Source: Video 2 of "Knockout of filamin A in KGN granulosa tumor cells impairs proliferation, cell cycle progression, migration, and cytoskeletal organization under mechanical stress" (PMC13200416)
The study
The authors use CRISPR/Cas9 to delete filamin A (FLNA), an actin-crosslinking protein, in KGN cells, a human ovarian granulosa cell tumor line, and compare knockout clones with wildtype cells in proteome, growth, shape, migration and response to shear stress.

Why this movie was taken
It is one of three wound-healing recordings (wildtype, KO 32, KO 33). This one most likely shows FLNA-knockout clone KO 32. Cells were seeded in a 2-well culture insert, whose removal leaves a cell-free gap, here between cell sheets at the top and bottom of the frame. Single panel, phase contrast, no fluorescent marker, 37 °C, medium with 10% serum. One frame every 20 min for about 72 h; the printed clock (h:min) runs from 00:00 to 71:40. Scale bar 100 µm.

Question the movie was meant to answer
How do cells lacking FLNA move and change shape at a gap, and how does the gap area change over time?

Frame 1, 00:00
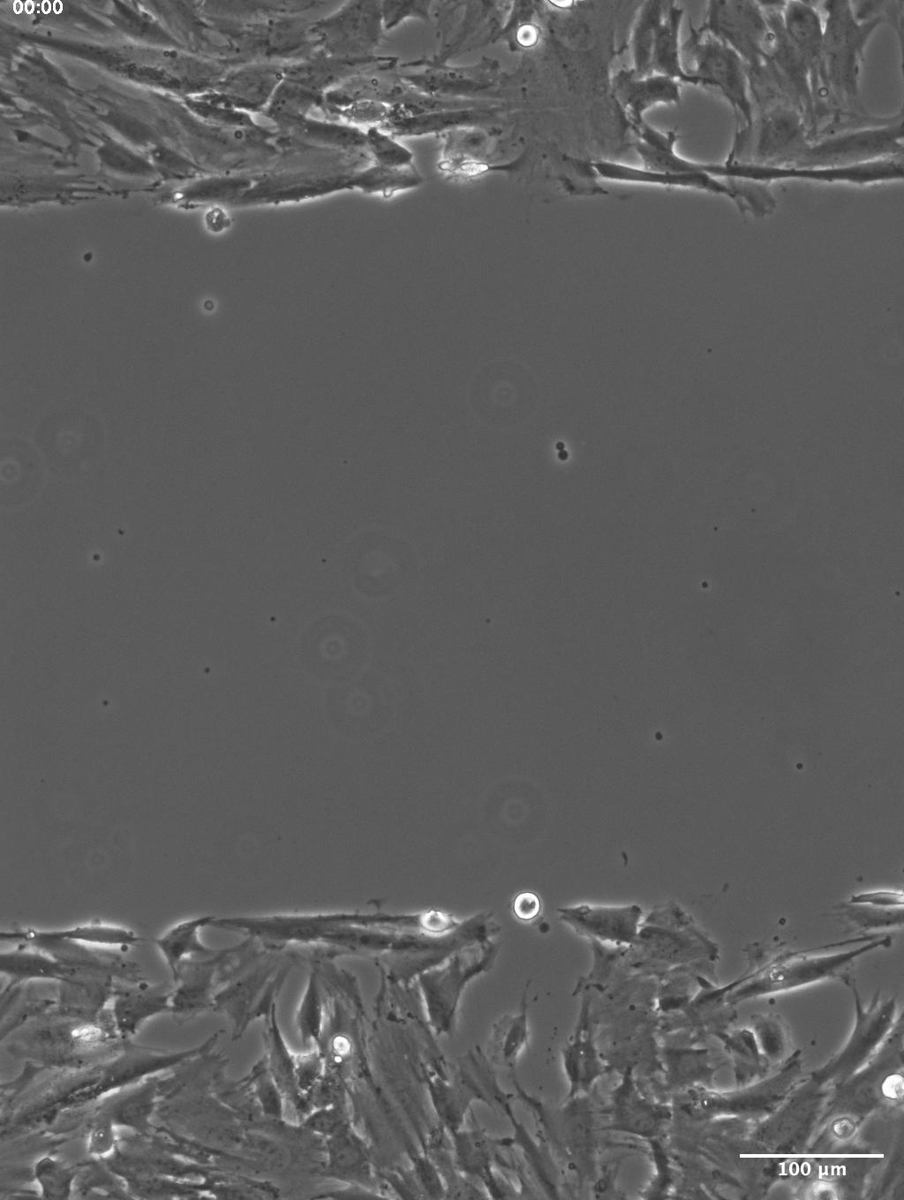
These are KGN granulosa tumor cells, most likely lacking filamin A, at the moment they gain free space to move into. A crawling cell pushes its front forward by polymerizing actin, grips the substrate through integrins, and pulls up its rear with myosin. Filamin A normally crosslinks actin filaments into a springy network and ties that network to integrins. Filamin-deficient melanoma cells bleb and migrate poorly, but in other cell types the loss is tolerated, perhaps because filamin B compensates. The gap therefore tests whether these cells can still protrude, polarize and advance. Cell division could also help fill it over 72 h.

The two sheets face each other across about 500 µm of bare substrate, and neither has visibly begun to invade. Several border cells lie stretched along the margin, probably because they spread against the insert wall, and broad lamellipodia pointing into the gap are not evident. Behind them, spindle-shaped and polygonal cells overlap and leave cell-free pockets, so this is a loose, mesenchyme-like layer rather than a tight epithelium. A few cells are round and phase-bright; they could be dividing, dying or poorly attached, which one frame cannot resolve. Without the wildtype recording, none of this shape can yet be attributed to filamin loss.

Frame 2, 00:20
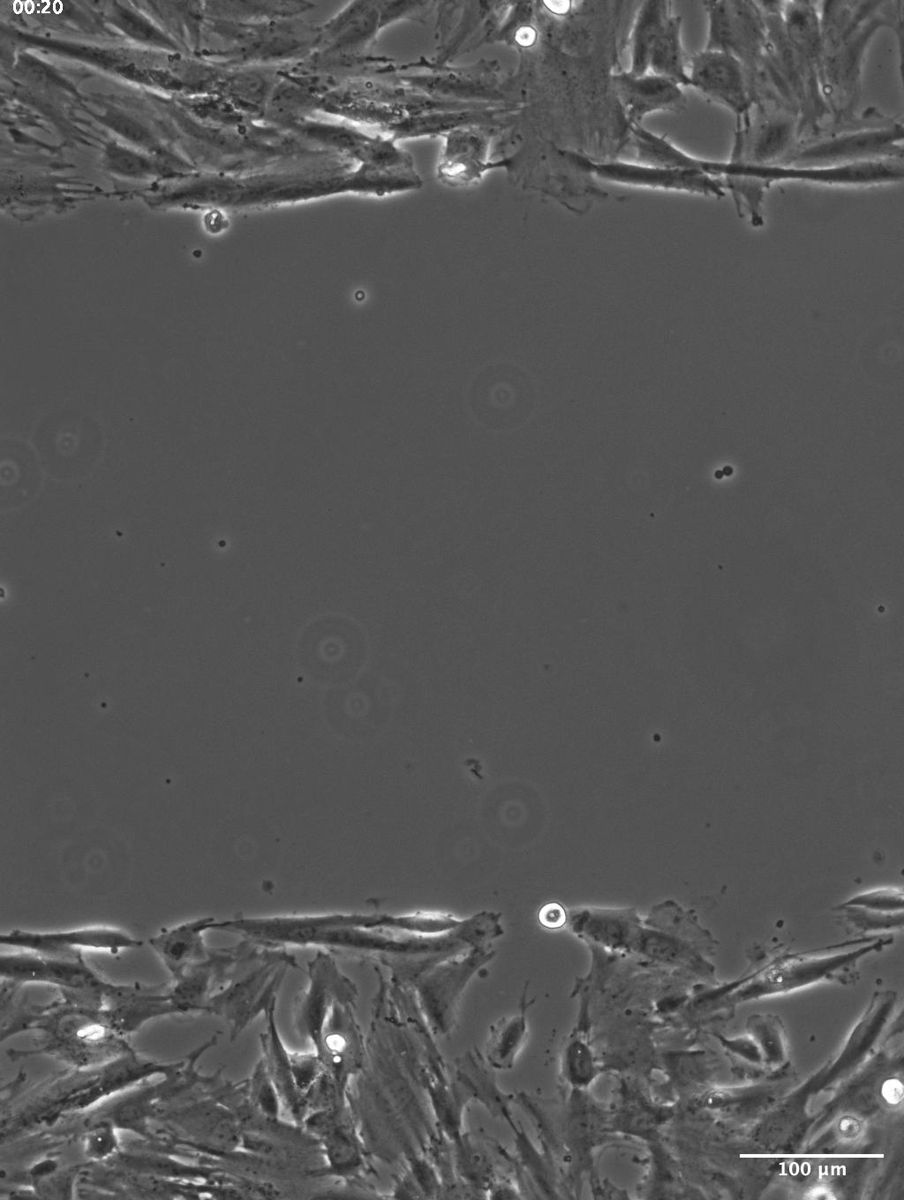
Border cells are starting to test the free substrate with local protrusions, but neither sheet has advanced as a whole. In the upper sheet, a broad, flat cell pushes a thin, ragged lamella roughly 10-15 µm into the gap, while neighbours on both sides extend thin processes. Below, the end of one elongated margin cell has become a blunt, ruffled tip facing the break in the border.

Fast, local extension with cell bodies nearly in place fits actin polymerization at the front, before adhesion and myosin pull the rear along. If FLNA is absent as expected, these cells can still start protrusions; whether they can hold and use them is not yet shown.

The long cells along the margin remain mostly parallel to it. A phase-bright, rounded cell on the lower border now appears flatter and spindle-shaped, probably by spreading, although a loose cell drifting off is possible. Another round cell shifted about 20 µm without spreading, so it is probably weakly attached rather than crawling.

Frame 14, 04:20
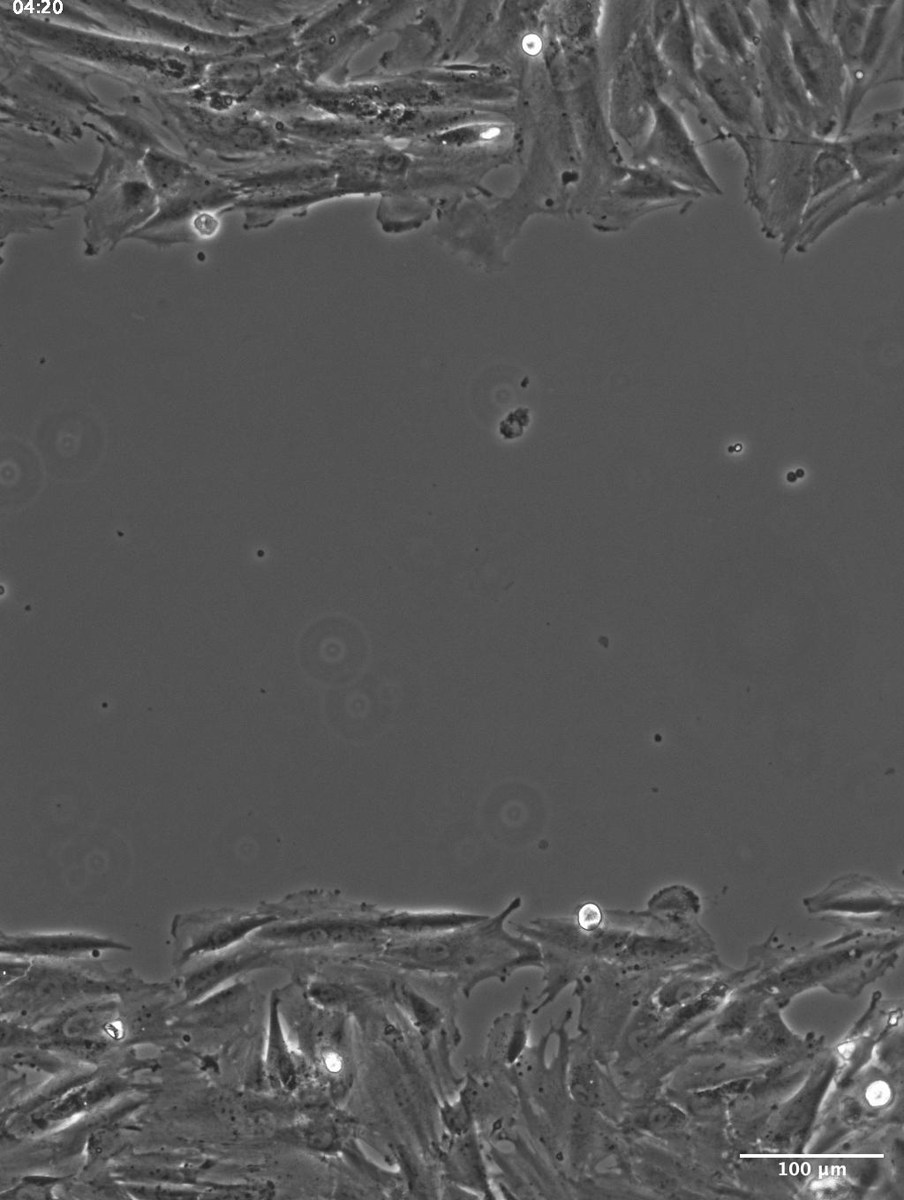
The border cells are now turning their early protrusions into advance, but unevenly and still by small distances. In the upper sheet, the broad, flat cell has kept and enlarged its lamella, and the front there has gained roughly 40 µm in four hours. Next to it, the long cells that lay along the margin have given way to tapered cells pointing into the gap. Probably new adhesions at the free side held the protrusions while the old ends let go, so the cells rotated their axis of traction. This answers the earlier doubt: these cells can sustain protrusions and polarize.

The lower sheet gains less, about 15-20 µm, because its long cells stay parallel to the edge and extend only thin lamellae sideways. Its cells first spread toward each other and bridged the break in the border; later one formed a dark, curled ruffle, perhaps a poorly anchored lamella folding back.

The round cell on this border has stayed round for four hours, too long for ordinary mitosis, and only shifts along the edge. Spreading and crawling therefore explain the advance so far.

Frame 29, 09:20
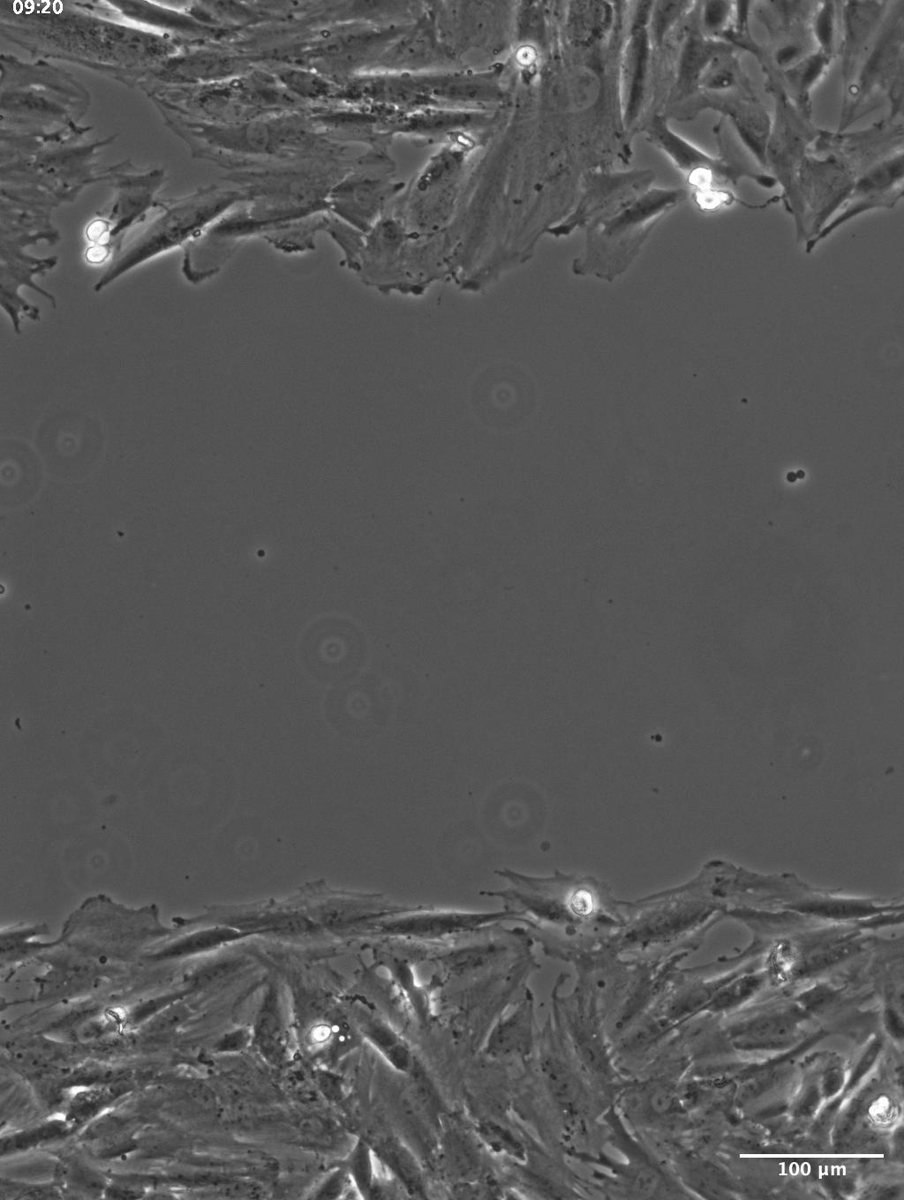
The border cells keep advancing slowly, and division now accompanies crawling. In the upper sheet, the broad lamella and its neighbours have merged into a wider front that gained about 20 µm in five hours, while cells at one flank pushed roughly 50 µm forward as ragged, separate tips. Pockets between cells remain, so this still looks like loosely coordinated migration.

In the lower sheet, the ruffling cell crept sideways along the border until it met its neighbour, closing a break. Its curled edge then flattened, perhaps because contact damped local actin protrusion. My suggestion of a folded, poorly anchored lamella now looks unlikely: the ruffle persisted for hours as a working front. Traction spent along the margin helps explain this sheet's small gain.

Near the upper front, one cell rounded up and within 40 min became two bright bodies; another bright pair appeared just as quickly. Both are probably mitoses, so these cells can cycle at the edge, but their daughters have not yet respread to cover ground.

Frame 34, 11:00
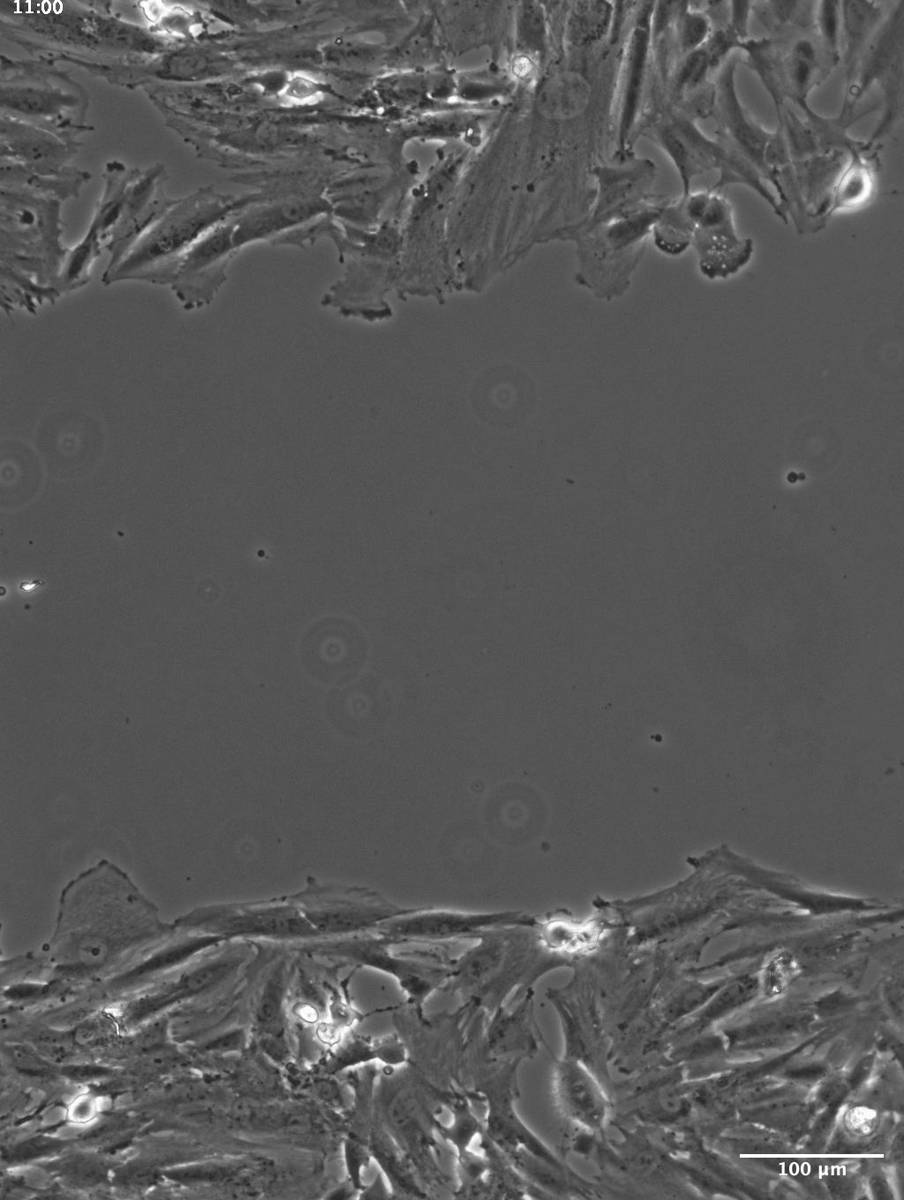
Division now adds to the advance, because daughter cells respread at the upper front. Both bright pairs flattened within about 40-60 min: one pair became slender cells among their neighbours, while the other opened rounded, ruffled lamellae into the gap. This supports the mitosis reading and suggests these cells can rebuild adhesions and actin-driven protrusions quickly after division. Another cell on this front has rounded up, perhaps entering mitosis.

The lower sheet both gains and loses ground. One border cell widened its lamella into a broad fan, moving about 25 µm forward in 100 min, its fastest push so far. Farther along, the cell under the long-lived round body pulled in its process between 10:20 and 10:40, then became a bright, irregular, bleb-like mass, and the border there fell back. Strong myosin contraction with adhesion loss is likely; apoptosis is plausible, but an abnormal division is not excluded. Blebbing alone cannot be assigned to filamin loss. Deeper in, cells contracted onto thin strands, opening pockets and showing how loosely this sheet is joined.

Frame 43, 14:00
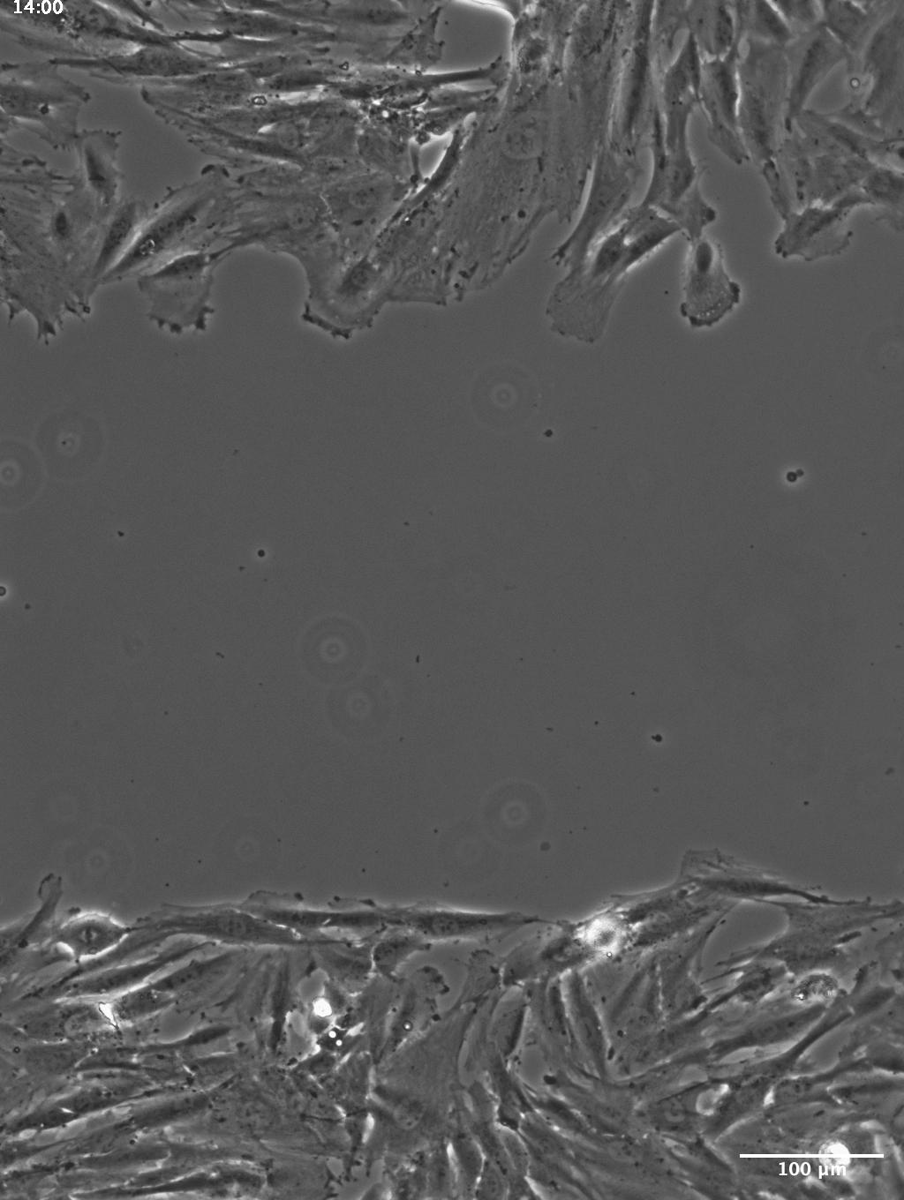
The two sheets now diverge: upper border cells turn protrusion into body movement, while the lower sheet makes no net gain. The upper front advances about 10-35 µm in three hours. One of the daughters already facing the gap has stretched into a tailed cell with a ruffled front, so it is crawling rather than merely respreading. The rounded cell farther along this front became a bright pair by 11:20 and flattened by 12:00, supporting mitosis.

On the lower border, the broad fan held until 13:20 and then collapsed within 20 min, losing about 40 µm. By 14:00 its cell is a compact, bright-edged lens with a dark bar across its middle, which fits condensed chromosomes lined up at metaphase. Mitotic rounding is therefore the likely cause: the cell probably dismantled adhesions that had held the fan for more than two hours, so the collapse is no evidence of weak anchoring.

The bleb-like mass compacted within 20 min to a round body, and flattened cells occupied the border around it. That makes apoptosis of the contracted cell less likely, though death is not excluded. Deeper pockets largely closed as cells respread, so some traction served repair within the sheet.

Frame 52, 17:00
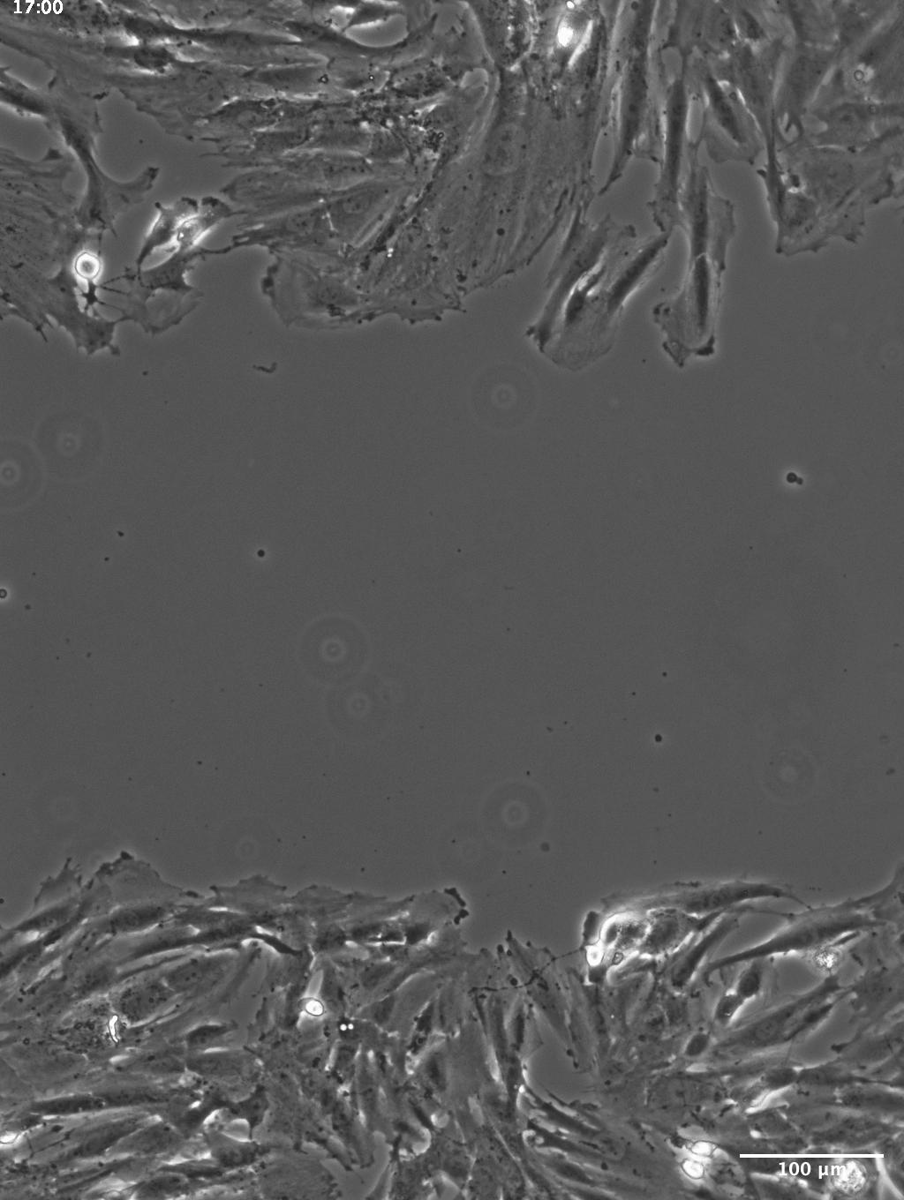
The lower sheet now gains and loses ground at once, because its border cells round up to divide and then rebuild their attachments. The former fan cell becomes two bodies by 14:20, which flatten by 14:40, so its collapse was mitotic rounding. On that flank the cells then replace the smooth, margin-parallel edge with ruffled lamellae reaching 30-45 µm into the gap. Nearer the long-lived round body, a long border cell let go of its neighbour by 14:40, was a bright oval by 15:00 and two bodies by 15:20. Two daughters with dark nuclei lay side by side by 16:00. Its rounding left a break about 80 µm wide, crossed by a thinning dark strand, probably a retraction fibre.

Deeper in this sheet, a cell round at 15:20 is a pair by 15:40 and two flattened cells by 16:40. So the lower sheet proliferates inside and at its edge: border divisions first cost ground, and their daughters then respread along the margin.

In the upper sheet, the tailed daughter lengthened and its front moved about 25 µm, so it keeps crawling, while the broad lamella barely advanced and cells beside it rounded up.

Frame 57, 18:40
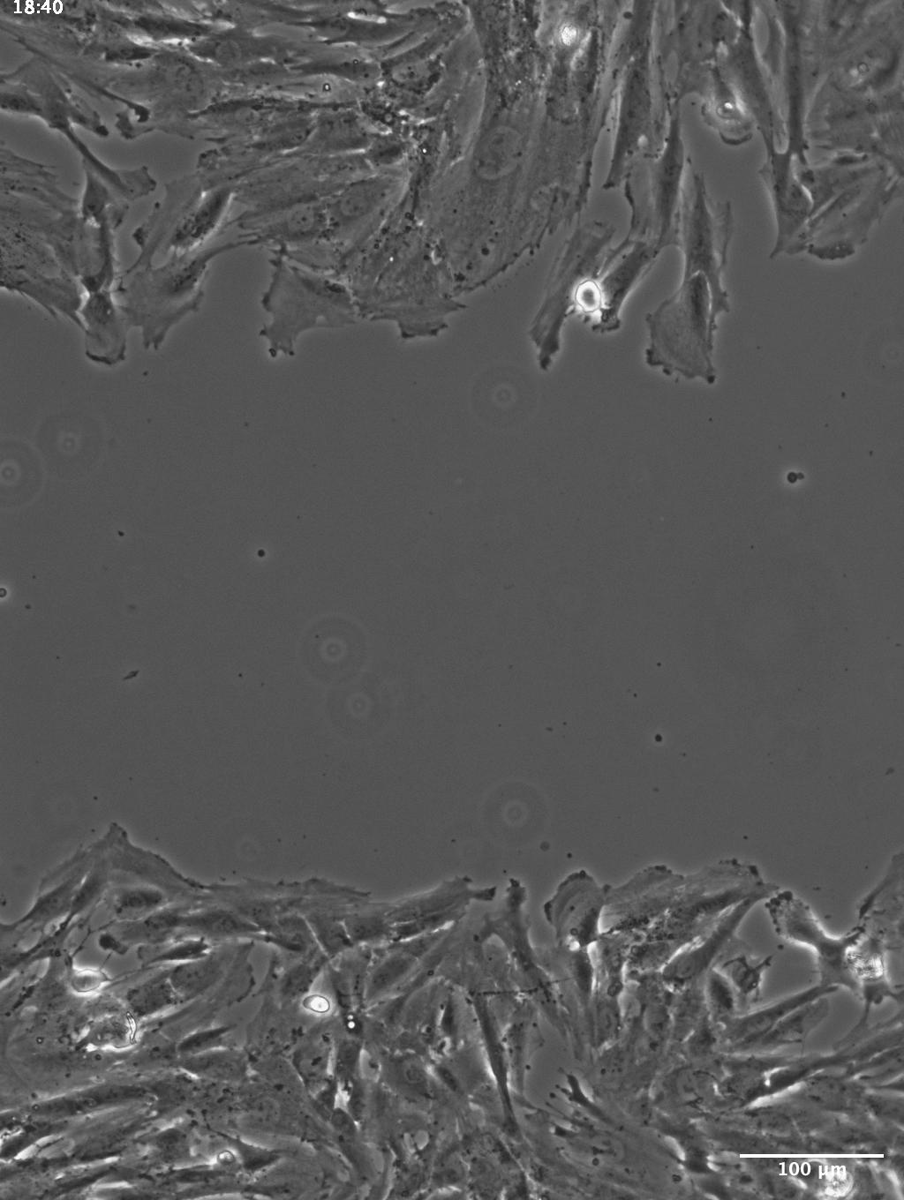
The lower border is rebuilding the stretch it lost, because its cells re-anchor and protrude again. Beside the break, a compact, bright-edged cell spreads a rounded, ruffled lamella about 30 µm forward, while a cell from deeper in pushes a blunt process up through the opening. Together they reduce the break to narrow clefts. The long cell lying along the margin also widens its lamella 15-20 µm into the gap, so it gains ground without turning toward it.

Nearby, a spindle cell draws in its processes by 17:20, is a bright sphere at 17:40, and by 18:00 sprouts ruffles. By 18:40 two fans joined by a waist fill part of the pocket. This timing fits mitosis, with daughters probably still connected, though a clear split is not visible.

In the upper sheet, the tailed daughter gains about 15 µm. Its neighbour loses its broad lamella and a cell there rounds up, probably entering mitosis: division may briefly cost the front traction. The cells that had rounded beside the broad lamella have respread.

